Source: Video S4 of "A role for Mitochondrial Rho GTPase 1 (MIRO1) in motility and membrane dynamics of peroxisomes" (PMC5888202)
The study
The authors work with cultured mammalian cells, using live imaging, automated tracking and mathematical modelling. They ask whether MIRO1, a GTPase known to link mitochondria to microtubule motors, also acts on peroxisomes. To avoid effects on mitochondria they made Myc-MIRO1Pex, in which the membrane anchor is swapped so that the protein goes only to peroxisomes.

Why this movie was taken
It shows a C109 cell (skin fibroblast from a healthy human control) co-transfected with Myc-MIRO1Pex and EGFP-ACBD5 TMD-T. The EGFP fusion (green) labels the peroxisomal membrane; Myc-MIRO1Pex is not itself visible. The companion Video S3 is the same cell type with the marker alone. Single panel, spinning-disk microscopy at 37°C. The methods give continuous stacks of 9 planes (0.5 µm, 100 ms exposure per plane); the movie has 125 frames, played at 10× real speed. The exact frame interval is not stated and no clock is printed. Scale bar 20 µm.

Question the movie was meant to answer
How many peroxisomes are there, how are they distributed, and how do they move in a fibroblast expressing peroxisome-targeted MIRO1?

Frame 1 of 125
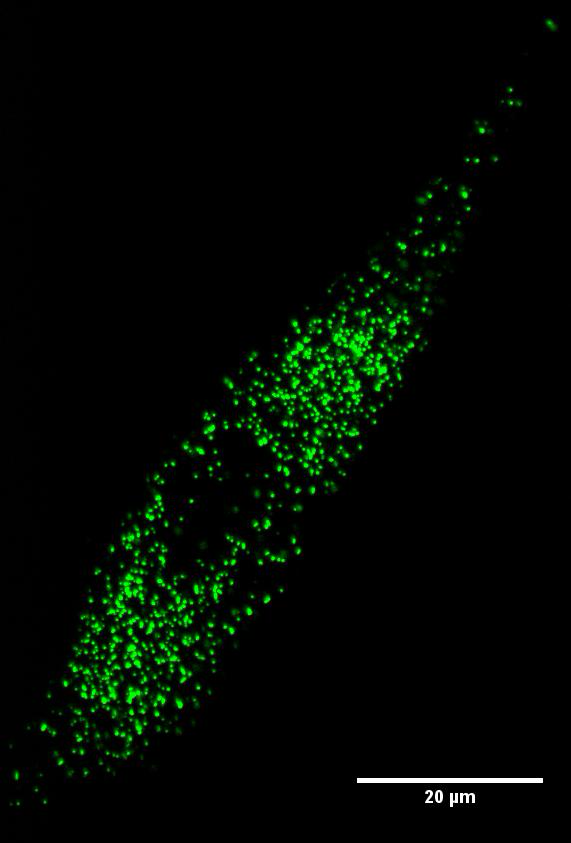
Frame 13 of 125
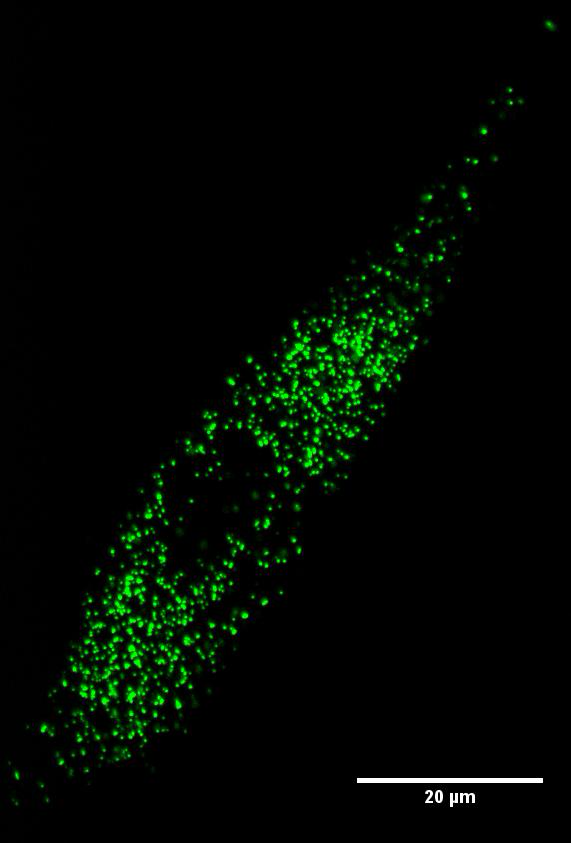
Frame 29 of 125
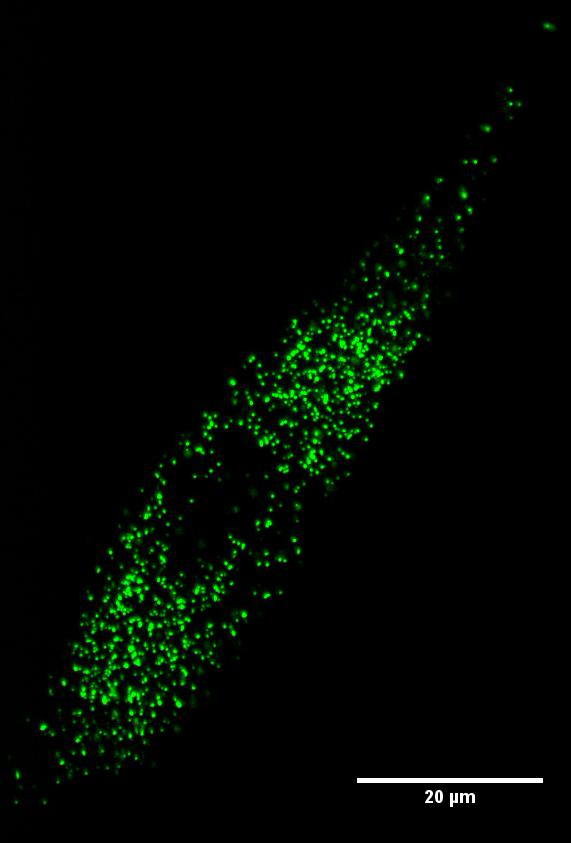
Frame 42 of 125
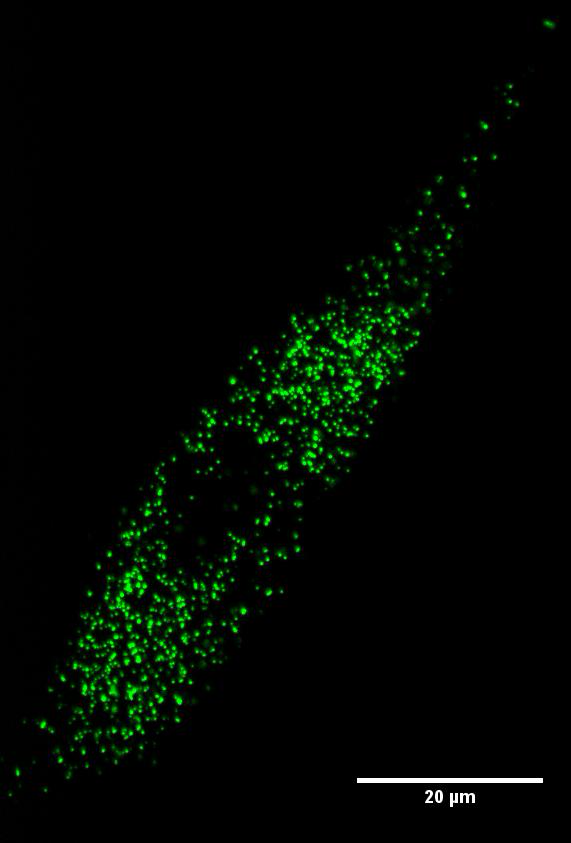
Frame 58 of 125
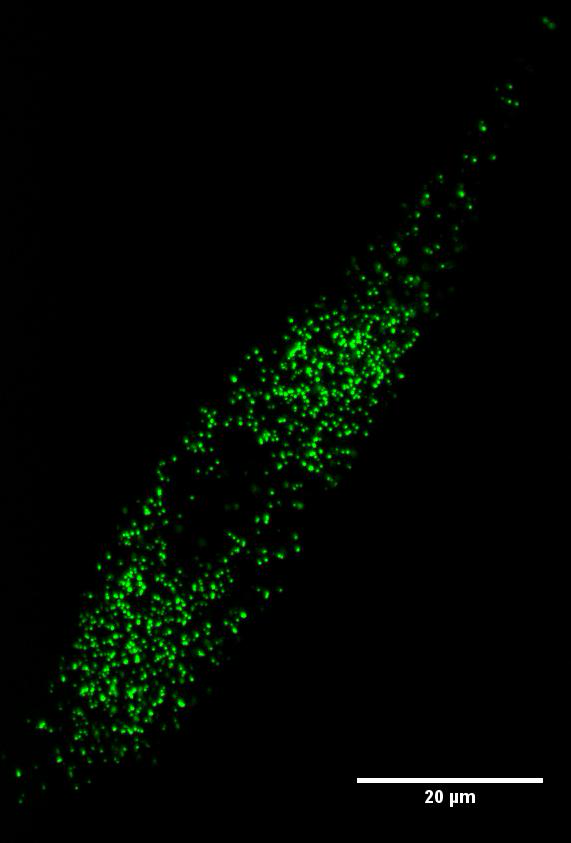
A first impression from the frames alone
A zone of high peroxisome mobility at the base of the process, between two quieter regions. Seen: most of the clear runs and reshuffles recorded in the notes fall here: the 4.8 µm outward run and its reversal, the roughly 2.5 µm dash in frames 97-101, and many 1-2 µm shifts both ways. The adjoining crowd and the sparser far process stay nearly still. At matched brightness, 10-14% of single-interval steps here exceed 0.3 µm, against 1-2% in the crowds and about 1% or less in the far process. Inference: density alone does not explain this, because the sparsest region is as still as the crowds. Mobility may depend on local ER contacts, microtubule density or mixed polarity, or local release from tethers. If peroxisomal MIRO1 supplies motors everywhere, restraint or track access rather than motor supply may set where they move.

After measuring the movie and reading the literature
Peroxisomes move most in pockets near cell edges
In the one healthy-donor fibroblast filmed with a peroxisome-targeted motor adaptor, peroxisomes at the base of a process and other thin edges move several times more than those in the crowded cell body; similar pockets occur in 2 of 2 other such cells (patient lines) and, more weakly, in 2 of 3 control cells.

No test here shows why peroxisomes move more in one place: microtubules, ER, thickness and MIRO1Pex dose are unlabelled, and no track crossed the border between zones. What follows is a pattern, not a cause.

The first reader saw that peroxisomes at the base of the upper process move more than those in the adjoining crowd. In this one cell, that is real. At matched brightness, steps over 0.3 µm are 17.2% of intervals in the base and 2.7% in the crowd, or 8.6% and 0.8% for the brightest spots. Trackers lose fast movers in crowds; implanted spots show a 1.6 to 2-fold under-count, leaving a gap of roughly three to six-fold. It persists for isolated spots and at matched density, is steady in time, and neighbours move independently.

"One mobile zone between two quiet regions" is less secure. The lower tip and edges are also mobile, and mobility falls from 13.7% within 1 µm of the edge to 0.8% deep inside. The far process has few tracks, and its dim ones move like those in the base. Peripheral pockets around a quieter cell body is the better description.

Pockets occur in 2 of 2 other MIRO1Pex movies and, weakly, in 2 of 3 controls. They supply 35-69% of large steps in the three MIRO1Pex cells and 0-9% in controls, though tiles were chosen by mobility. Three measurements limit the MIRO1 claim. Control S3 already has an edge gradient, 2.1% to 0.2%. Bright spots in S8 show almost none. And the cell body is itself more mobile with MIRO1Pex: median tile 0.8-1.5% against 0-0.5%. MIRO1Pex may simply scale up a bias that all cells share.

Restraint or track access fits but is untested. Sorting of small, freed peroxisomes to the edge is a strong rival. Base motion is larger rather than clearly directed: MSD exponents match the crowd's and large steps show no persistence.

The paper reports whole-cell motility and pooled speeds and itself proposes that ER tethers oppose MIRO1 pulling. I found no regional analysis. The nearest paper opened, PMC5294785, shows that losing the ER tether raises fibroblast peroxisome movement, cell-wide. Search abstracts report faster peripheral motion for endocytic cargo and lysosomes. What remains new is the regional map for peroxisomes, from one cell per condition.

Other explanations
1. Sorting: small, freed or MIRO1-rich peroxisomes gather at the edge. About 35%. For: dim spots move more everywhere; the paper says motility rises most in smaller peroxisomes of patient cells. Against: brightest base tracks are still about 14 times more mobile than crowd ones, n=14. Not separable: 0 crossing tracks.
2. Linking loss, dim localisation or drift as full cause. About 5%: implants, isolated spots and density bins argue against it in the main cell, but it inflates the ratio; not tested by implants in S6 or S8.
3. Focus change or thickness. About 5-10%: blurred spots at the base suggest z movement; bright sharp spots also travel.
4. Collective movement of the process: not supported (neighbour correlation 0.012).
5. Overlapping spots in a thick crowd look still: a contributor; isolated crowd spots move more than the average crowd spot (7.9 vs 2.7%) but less than the base (23.5%).
6. Local loss of the ACBD5-VAPB tether or mixed microtubule polarity: untested versions of the main explanation.

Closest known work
Nearest opened: PMC5294785 (passages): ACBD5 loss raises peroxisome movement in human fibroblasts. Same organelle, cell type and restraint idea; whole-cell only, no MIRO1. Left as new: the regional map and its comparison with MIRO1Pex.
PMC5888202 (source, opened): whole-cell rise with MIRO1Pex.
PMC6307868 (passages): ACBD5 overexpression cuts peroxisome long-range movement in neurites by 70%.
PMC7001505 (passages): Miro affects short-range, ER-linked peroxisome displacement; warns that speed thresholds mix motion types.
PMC7966214, PMC6284566 (reviews, passages): no regional peroxisome mobility in the passages read.
Not opened, search text only: PMC9035719, endocytic cargo moves faster in peripheral than perinuclear regions; PMC12864862, perinuclear lysosomes less mobile than peripheral; PMC8316374, SNX19-ER tether restrains endolysosomes. These state the same spatial rule or restraint for other organelles.

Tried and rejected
Linking bias: implants, isolated spots, density bins shrink but do not remove the gap. Drift and flow: corrected; neighbour correlation near zero. Bleaching or one-off event: five steady blocks. Axis-aligned transport: 39% of large base steps within 30° of the axis against 33% by chance, same as the crowds. Directed motion from MSD: not shown. Crossing tracks: none. Far process as a firm quiet region: too few tracks, dim ones mobile. My first draft said the cell body stays near control levels; withdrawn, as tile medians are raised. Frame interval is not stated, so no speeds are given.

